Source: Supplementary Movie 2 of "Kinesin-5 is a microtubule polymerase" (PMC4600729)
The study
The authors use an engineered, stable kinesin-5 dimer (motor domain and neck linker of Xenopus laevis Eg5 fused to the coiled coil of Drosophila kinesin heavy chain, without the tetramerization domain and tail) and purified tubulin to ask how the motor interacts with microtubule plus ends and whether it affects microtubule dynamics.

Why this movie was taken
To look at the plus ends of microtubules while they are in a solution with the motor. There are no cells. Microtubules are extended from GMPCPP seeds fixed to a coverslip, in 10 µM unlabelled tubulin with 20 nM GFP-labelled Kin5_18 (the dimer with its native 18-residue neck linker) at 32°C, and imaged by TIRF microscopy. The tubulin is dark: all the signal (white on black) is GFP motor bound to microtubules, enough to outline them whole. Single panel; the clock is printed at the lower right, 0.0 to 199.5 s over 400 frames, about 0.5 s apart. Scale bar 2 µm (upper left). No label marks the seeds or which end is plus.

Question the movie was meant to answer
What do microtubules and their ends look like, and how does their shape change over time, in the presence of kinesin-5?

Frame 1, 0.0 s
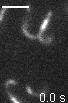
Each assembly here is a polymer of dark tubulin made visible by the kinesin-5 dimers walking on it. GMPCPP seeds, which barely depolymerize, template growth; αβ-tubulin adds to protofilament ends, and lateral bonds between protofilaments normally close the lattice into a stiff, straight tube. Native Eg5 is a tetramer that slides antiparallel spindle microtubules apart. This dimer keeps the plus-end-directed stepping but lacks the tetramerization domain and tail, so the experiment can ask what the motor domains alone do to a growing end.

The polymers are already extended and strongly bent. One short, straight segment binds motor densely and is probably a seed; fainter polymer continues from both its ends, and at the lower end it meets a wide arc on one side and a diffuse patch on the other. Another bright segment below leads into a tight hook. These bends have radii of roughly 0.5–1 µm, whereas intact microtubules have millimetre persistence lengths and rarely bend so sharply without force. The curved parts may therefore be incomplete lattices, sheets or few-protofilament extensions, with the motor perhaps stabilizing them. Dimness could mean fewer motor sites, but also polymer moving or lifting out of the TIRF field. One frame cannot show whether the arc and segment are joined or merely cross.

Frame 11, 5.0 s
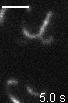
The lower end of the upper polymer appears to divide into two flexible extensions curving away from each other. The diffuse patch in my first note resolves into a second curved arm: it sharpens into a hook by 1.5–2.5 s, blurs, sharpens again, then fades by 5 s. Both arms seem to leave the same junction throughout, which favours a split end over two polymers merely crossing, though it does not prove it. Separate groups of protofilaments, each missing lateral neighbours, could bend this way. Their blurring probably reflects thermal swinging, since a few seconds of tubulin addition would add only about 0.1 µm at typical rates.

The straight segment stays densely decorated until 4 s, then dims by at least a quarter, though it remains brighter than the arc. The background from unbound motor halves at the same moment, so much of this loss probably comes from focus or illumination. Because the segment was at the display's ceiling beforehand, the frames cannot say how much motor left it, and the seed assignment stands.

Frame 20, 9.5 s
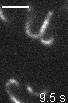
Both extensions keep their curvature while they move, which suggests the bend is built into the polymer and is not just a momentary thermal flexing. The shorter arm goes from a blur to a sharp hook still joined to the junction at 8 s, then its outer part becomes brighter than the long arc by 9–9.5 s while its root stays dim. The whole field brightens too, but the arc gains far less. Motors stepping at Eg5's speed, about 0.1 µm/s at most (PMC1716758), could not redistribute so far in a second, so the arm has probably swung down toward the glass; added binding from solution is possible.

The long arc again continues into a faint, diffuse stretch roughly 1 µm long, hinted at in the first frame. Growth cannot add that in a second, so this is probably existing polymer re-entering the TIRF field.

The straight segment recovers its dense decoration mainly from 7.5 s, in step with the background, so its dimming was largely a change across the whole field and the seed assignment is unaffected. Below, a faint curve now links the hook to its bright segment, consistent with one polymer.

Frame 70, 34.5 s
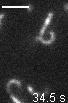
The two extensions now have opposite fates. The long arc fades, returns and fades again, so it is swinging and not simply depolymerizing: its outer part is nearly gone by 14–15 s, the whole curve is back by 16.5 s, it blurs, briefly returns at 18.5 s, and from about 20 s only a diffuse stub remains at the junction. Tubulin addition could not rebuild over half a micrometre in a second or two, so existing polymer must have moved in and out of the TIRF field. Its final absence could still include some shortening.

The shorter arm instead extends its curl upward and inward, gaining about 0.5 µm, most of it between 15 and 28 s. That gain, around 1–2 µm/min, suggests tubulin addition, though some polymer may also have settled toward the glass. New length continues the same bend, radius about 0.4–0.5 µm, as expected if curvature is built in during assembly. The arm's root is now continuous with the stem, strengthening the split-end reading; different protofilament groups probably behave independently beyond the junction. The stem persists, and the lower hook retains its overall bend while its tip creeps outward.

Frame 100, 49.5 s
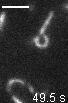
The shorter arm closes into a ring, and it does so by bending, not by growing. It stays an open hook through 44.5 s with no clear net tip advance, then by 47 s its free end lies against the stem and a loop about 0.8 µm across persists at 49.5 s. The tip had to cross roughly half a micrometre in 2.5 s or less, over ten times farther than growth at my earlier 1 µm/min would carry it, so existing polymer must have moved. That also weakens my reading of the earlier curling as mainly tubulin addition.

The stem's lower part now bulges into the loop, so curvature seems to reach into previously straight polymer. Probably an incomplete lattice relaxed toward its preferred curve, helped by thermal motion; tip contact or motor-induced strain could contribute, and projection may hide a gap.

The lower hook keeps its curve while its tip reaches farther toward the neighbouring segment, by about 0.3–0.4 µm over this interval, mostly after 42 s. Growth at 1–2 µm/min would explain this, with uncurling or settling toward the glass as alternatives, and the gap between the two is now narrow.

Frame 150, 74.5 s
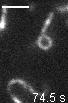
The ring now behaves as a lasting structure: its polymer stays coiled at about 0.8 µm across for the whole 25 s, becoming rounder and more evenly decorated. Thermal closure alone should let the tip swing free again, so built-in curvature, perhaps with the tip held against the stem, is more likely. Growth at my earlier 1 µm/min would add about 0.4 µm, yet the ring neither clearly widens nor shows a lasting brighter sector from overlap; the tip has probably slowed, or grows out of view. The ring blurs near 62 s, then recovers and shifts about 0.2 µm sideways as the stem flexes, with its upper end nearly fixed. The long arc's stub keeps reappearing beside the junction.

Motor again concentrates on the stem's upper part from 53.5 s, which supports a seed there.

The lower hook joins its neighbour in a continuous arch from about 53 s, after its tip had closed the gap gradually. That favours tip growth across the gap over sudden settling.

A faint new polymer end enters beyond the stem's top and advances toward it by roughly half a micrometre, probably by growth.

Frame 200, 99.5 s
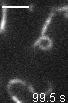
The coiled polymer keeps its tight bend, and the short projection beside it becomes more prominent. The projection leaves the place where ring and stem meet, exactly where the long arc's stub has appeared on and off since that arc faded. It is a bulge at 78.5 s, reaches well outward by 90.5–91 s while the ring itself dims, looks shorter at 94.5 s, and remains as a distinct tail about 0.5 µm beyond the loop at 99.5 s. New polymer of that length over 25 s would fit tubulin addition at about 1 µm/min, but the uneven advance and the stub's earlier presence point to swinging of an existing arm. The coil's tip growing past the stem remains possible. The persistent loop again favours built-in curvature.

The new polymer beyond the stem's top arrives there by about 84 s, so the stem now looks like one polymer with a kink.

Dense motor signal on the neighbouring polymer beside the stem shifts along it and back within seconds, reversing too fast for stepping, so overlapping or moving polymer is likelier. The lower arch persists, and a faint segment beyond it becomes clearer, perhaps its continuation.

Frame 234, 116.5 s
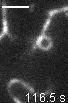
The polymer beside the ring now also shows an end dividing into two arms, so splitting is not peculiar to the first polymer. A faint arm flares toward the ring by 108 s and stays through 116.5 s, while a brighter arm bends the other way from the same point. Roughly 0.4 µm appearing within 3 s is too fast for tubulin addition, so the fork probably existed already and swung into the TIRF field; the whole end also shifts about 0.2 µm, bringing the brighter arm into view. Separate protofilament groups curving apart would explain it, though crossing polymers remain possible.

The ring keeps its size, as expected of built-in curvature. From 111 s motor signal rises where the ring meets the stem, its peak moving about 0.5 µm in 2.5 s, faster than Eg5 steps. Overlapping polymer is likelier than motor transport, and diffuse signal outside the ring suggests that the tail, or perhaps the lost arc, is still swinging there. The lower arch is essentially unchanged.

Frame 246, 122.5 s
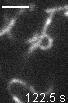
The polymer beside the ring abruptly changes shape, showing that its densely decorated segment is not firmly held to the glass along its length. It stays nearly upright through 122.0 s, then within half a second swings from about 10° to 40° off upright toward the stem, and its sharp bend opens into a shallow curve. Growth or motor stepping could not do this so fast; release of a surface contact or of stored bending strain is more likely. Its fainter side arm remains as a short spur, consistent with a split end.

Where the ring meets the stem, two flexible extensions fan out from about 120.5 s, each about 1 µm long. They appear, blur and return within seconds, so existing polymer is swinging into the TIRF field; one may be the lost long arc. The ring stays coiled.

The polymer that arrived at the stem's upper corner now projects past it as a short spur. Its end has come from beyond the stem and overtaken it, so this is probably two crossing polymers, one still growing, and not one kinked or branched polymer.

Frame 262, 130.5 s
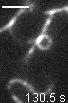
The stem and one of the two extensions beyond the ring come into line, so a nearly straight polymer now runs past the ring, which sits against its side. Over 122.5–128 s the stem's lower part swings about 0.2–0.3 µm while the ring barely moves, shifting their contact from the ring's top to its flank. This fits a split lattice, one protofilament group continuing fairly straight while another is coiled; a single polymer looping across itself would look similar. The junction becomes the brightest region, probably because motor-decorated polymers overlap there, though local binding is possible. The second extension kinks, straightens, then fades to a diffuse stub, probably by swinging out of the TIRF field.

The neighbouring polymer's fork is clearest at 124–128 s: one long arm lies almost straight, while the curved side arm then dims. That strengthens the split-end reading and shows that arms from one fork can differ in curvature. The lower arch is essentially unchanged.

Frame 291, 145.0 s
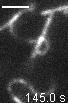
The ring, stable in shape for most of the interval, deforms abruptly at the end and begins to move. It stays round against the nearly straight polymer through 144.5 s. At 145 s it is a narrower, longer loop with a dim far side, its centre already about 0.3 µm farther out along the straight polymer, and the stem has swung steeper. Tilting out of the TIRF field would explain the narrowing and dimming, but not the displacement, so the loop itself probably flexed and slid as the stem moved. The motor-rich patch at the junction persists until then, more consistent with lasting overlap than with passing motors.

The neighbour's curved side arm lengthens toward the ring's faint stub by 135.5 s, nearly reaches it at 139–140 s, then shows mostly its root, which is sharp again at 145 s: existing polymer swinging.

The spur above the stem lengthens steadily, adding about 0.25 µm in this interval, roughly 1 µm/min, and reaches about 0.7 µm. Such even advance fits tubulin addition better than settling. The lower arch joins the bright segment beneath it most clearly at 133–135.5 s, supporting one continuous polymer.

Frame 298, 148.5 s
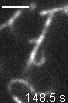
The coil slides outward and then opens. Its polymer recovers the round, 0.8–0.9 µm ring by 146 s, so the narrowing at 145 s was elastic, but the ring now sits about 0.6 µm farther along the straight polymer than at 144.5 s. It blurs at 148 s, and by 148.5 s it is an open hook, no longer visibly joined to the stem at the motor-rich junction but rooted more than 1 µm beyond it, while the straight stretch up to the root has lengthened. Movement this fast exceeds assembly and Eg5 stepping, so existing polymer is rearranging. Probably a contact at the junction let go at 144.5–145 s, and the strained coil then ran outward and unrolled, although its upper side may merely have tilted out of the TIRF field. The hook keeps its curve, so built-in curvature survives. The junction dims and a bright patch appears near the hook's root, as shifting polymer overlap predicts.

The neighbour's side arm briefly extends at 146–147 s as a faint arc reaching the junction's stub, then fades. The stub may therefore belong to a bridging polymer, weakening my reading of this arm as an independent split end.

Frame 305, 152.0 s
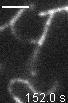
The released hook keeps running outward and unrolls, leaving a faint, gently curved extension about 2.4 µm long below the junction. The hook is sharp at 149 s, shrinks from 149.5 s as the straight stretch below the junction lengthens, and by 150.5–151 s only a small patch remains at the far end, about 0.5 µm farther out. The root has moved outward almost continuously since the ring began to slide, by about 1.6 µm in 7 s. That is some 0.2 µm/s, faster than Eg5 steps and far faster than assembly, so existing polymer has rearranged. A hook that shrinks while the straight part grows is what unbending predicts, which would make its curvature less fixed than I inferred; rotation that shows the curl edge-on, with the patch as its end, is less likely but possible.

The stem stays densely decorated down to the junction, but below it the motor signal falls sharply. This fits a full lattice giving way to fewer protofilaments, although separation of overlapping polymers or lifting out of the TIRF field would also dim it.

The neighbour's faint arc now repeatedly reaches toward the junction's stub, strengthening the case for a bridging polymer. The lower arch persists.

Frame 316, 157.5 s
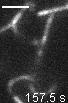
The former coil now behaves as a flexible, nearly straight extension that swings into line with the stem. Over 152–156.5 s the stem's lower part shifts about 0.2 µm, and the two form an almost continuous line reaching the lower arch. The extension's visible length stays near 2.4–2.5 µm, so existing polymer has probably rearranged. No curl returns, which favours true unbending, although its outer part dims again by 157.5 s and could hide one. The sharp drop in motor signal at the junction also becomes gradual, so my suggestion that the lattice loses protofilaments exactly there is weaker.

The polymer above the stem keeps advancing at about 1 µm/min, and patches of motor run along it toward that tip at roughly 0.1 µm/s, Eg5's known speed (PMC1716758). Because Eg5 walks toward plus ends, this spur is probably a growing plus end supplied by walking motor.

The lower arch changes as the extension reaches it: its crest lengthens sideways while the descending limb becomes faint and offset. Contact could have disturbed it, or the arch may be two overlapping polymers. The arc from the neighbour's fork nearly bridges to the junction's stub at 153–154 s, then shrinks to its root while the stub remains, so the two may be separate ends.

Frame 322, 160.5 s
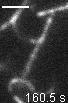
The extension below the junction proves to be long, nearly straight polymer that moves in and out of the TIRF field as a whole. It fades to a diffuse stub over 158–160 s, then by 160.5 s is sharp for about 3.2 µm, down to the crest of the lower arch. Half a second allows almost no tubulin addition, so existing polymer has swung down to the glass, perhaps steadied by touching the arch. No curl is visible, although its tip could be hidden against the arch; this further favours true unbending of the former coil. Motor decorates it fairly evenly, so its earlier dimness says little about missing protofilaments.

The stem's lower part swings about 0.25 µm with it, and the motor-rich junction persists. A gap now separates the stem's top from the polymer above, favouring crossing over branching.

The arch's crest and descending limb stay offset until 159 s, then rejoin by 159.5 s: either one polymer flexing or two ends meeting. A faint arc again nearly links the neighbour's fork to the junction's stub, so bridging remains open.

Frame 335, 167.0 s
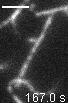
The extension now lies across the lower arch rather than ending at it. A short spur emerges inside the arch by 161.5 s, and by 165 s it is in line with the extension, about 0.6 µm past the crest. It appeared within a second, too fast for tubulin addition, so existing polymer probably swung down to the glass. The spur blurs and sharpens, and any lengthening over these few seconds is within its movement. Motor signal on the arch becomes brightest at the crossing, as overlap predicts. If the spur is the extension's tip, it carries no wide curl, which supports true unbending of the former coil, although a small hook could be unresolved.

The extension's lower part shifts about 0.3 µm as stem and extension straighten. The junction's motor-rich patch then evens out by 166–167 s while its stub persists, so the earlier excess probably depended on a changeable overlap or on height above the glass.

The gap above the stem closes by 164–166 s, so it reflected the stem's movement and says little about crossing there. The neighbour's faint arc again approaches the stub, then fades, so bridging stays unresolved.

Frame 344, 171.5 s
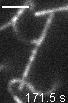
The stem now appears to bend smoothly into the side stub, while the extension leaves below the bend across a dim neck, clearest at 170–171.5 s. A split lattice would do this, with one protofilament group curling sideways and another continuing straight, though two crossing polymers could look similar. From the neighbour's fork, a faint arc runs to the stub almost without a break at 169 and 171 s. Its repeated return along the same path strengthens the case for a polymer bridging the two, although end-to-end contact remains possible.

The extension's lower part swings about 0.25 µm, sliding its crossing along the arch. The spur inside the arch moves with it and stays in line, supporting its identity as the extension's tip and arguing against a firm attachment at the crossing. As the crossing moves, the arch's brightest motor signal no longer lies there.

Beyond the arch, its faint continuation curves the opposite way by 170–171 s, so this polymer, if single, does not bend in only one direction.

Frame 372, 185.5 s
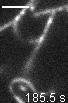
The extension lifts away from the glass and leaves the arch intact, so contact with it was not what bent the arch. The extension stays sharp across the arch until about 181 s, then its lower part dims by 183 s and becomes a diffuse haze by 185.5 s, probably by swinging up out of the TIRF field. The arch meanwhile becomes smooth and continuous with the bright segment, which supports a single polymer with built-in curvature. Before lifting, the spur creeps farther inside the arch, about 0.2–0.3 µm beyond its 165 s position by 180 s, near the 1 µm/min of a growing end. It then persists as an isolated motor-rich spot. A tip held near the glass while the middle bows upward would explain this, though the spot could be a separate object.

Patches of motor run down the extension from the junction toward the arch at about 0.1 µm/s, clearest at 175–180 s. That is Eg5's pace and direction if the extension's far end is a plus end.

The dim neck below the junction fills in by 174 s, weakening my argument for a split there. The neighbour's arc reaches the stub almost unbroken at 174 and 178.5 s before fading, which further favours a flexible polymer bridging the two.

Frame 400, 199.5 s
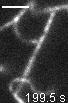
The extension returns to the glass and now runs through the arch to the bright segment beneath. It is sharp again by 186 s, half a second after its haze, showing that this was lifting, not loss. The motor-rich spot becomes the end of a continuous strand inside the arch by 186.5 s, restoring it as the extension's outer part, and by 190–192.5 s this strand meets the bright segment. It passes about 1.2 µm beyond the crest, roughly half a micrometre more than at 165 s. Because the gain continues the earlier gradual creep, tubulin addition at about 1 µm/min is the likeliest cause, although part of the strand could belong to the lower polymer.

This new reach is nearly straight while the arch keeps its S-shaped bend, so curvature differs between polymers under the same motor. The former coil has not recoiled, perhaps because its lattice has closed or its tip is held.

The neighbour's arc is nearly continuous with the stub from about 187 s onward, favouring a bridge. The spur above the stem, whose advance had slowed, disappears within about a second by 197 s, too fast for depolymerization of its whole length, so it has probably swung away.

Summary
GMPCPP seeds template the addition of dark tubulin, and bound kinesin-5 dimers reveal the polymer. The stem's densely decorated segment is probably a seed. At 0–10 s its lower end carries two curved extensions, which suggests that protofilament groups have separated, although crossing polymers cannot be excluded. The longer arc fades and returns until about 20 s, so it swings out of the TIRF field, leaving a stub. The shorter arm bends into a ring 0.8–0.9 µm across at about 47 s. The ring lasts almost 100 s, then from 145 s slides outward along the straight polymer, opens to a hook by 148.5 s and unrolls by 151 s. A nearly straight extension occupies its place, reaching the lower arch by 160.5 s and passing through it by 190–199.5 s. The arch stays curved throughout. Abrupt changes are too fast for assembly or stepping, so flexible polymer is moving. Slow, even advances near 1 µm/min, clearest in the spur above the stem, are probably growth. Motor patches run toward the free ends of the spur and the extension at about 0.1 µm/s, as expected for Eg5 walking to plus ends.

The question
The movie answers partly. With kinesin-5 present, microtubules carry long, flexible, often curved extensions instead of short blunt ends. These bend at radii near 0.4–1 µm, coil, swing and sometimes straighten. The frames at 0.0, 74.5 and 130.5 s show the curved arms and ring, those at 145–160.5 s the sliding, unrolling and straightening, and 199.5 s shows straight and curved polymers together. The curvature is therefore long-lived but not permanent. A companion field under the same conditions also shows a coil that opens, whereas the one microtubule in the kinesin-1 movie, with the same tubulin but 100 nM motor, stays straight for 300 s. That fits an effect particular to kinesin-5, but there is no motor-free control. Incomplete or split lattices are the best explanation, though protofilaments are not resolved. Plus ends are not marked; motor direction suggests them for two polymers only.

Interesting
1. The coil stores strain yet straightens. Its end runs outward about 1.6 µm in 7 s, twice as fast as the motor walks, while the hook shrinks, so it probably unrolled after a contact let go, perhaps as its lattice closed. Opening: fairly sure. Closure: speculative, because a straight arm already coexisted with the ring, and the later extension (over 3 µm) exceeds the ring's 2.5 µm contour. Test: mark the seed and label tubulin sparsely, then use cryo-electron tomography to count protofilaments.

2. The ring is far wider than the tens-of-nanometre curls of single protofilaments known from depolymerizing ends. Remaining lateral bonds, or bound motor, may limit bending; simulations find that larger protofilament clusters are straighter (PMC12146719). Moderately sure. Test: compare curvature across motor concentrations, nucleotide states and a non-binding mutant.

3. The polymer above the stem advances steadily at about 1.1 µm/min, slowing after 170 s, while motor runs toward its often motor-rich tip. It is probably a growing plus end supplied by walking motor. Fairly sure of the growth and direction; whether motor speeds growth is unknown. Test: polarity-marked seeds, two-colour TIRF and single-motor dwell times at the end.

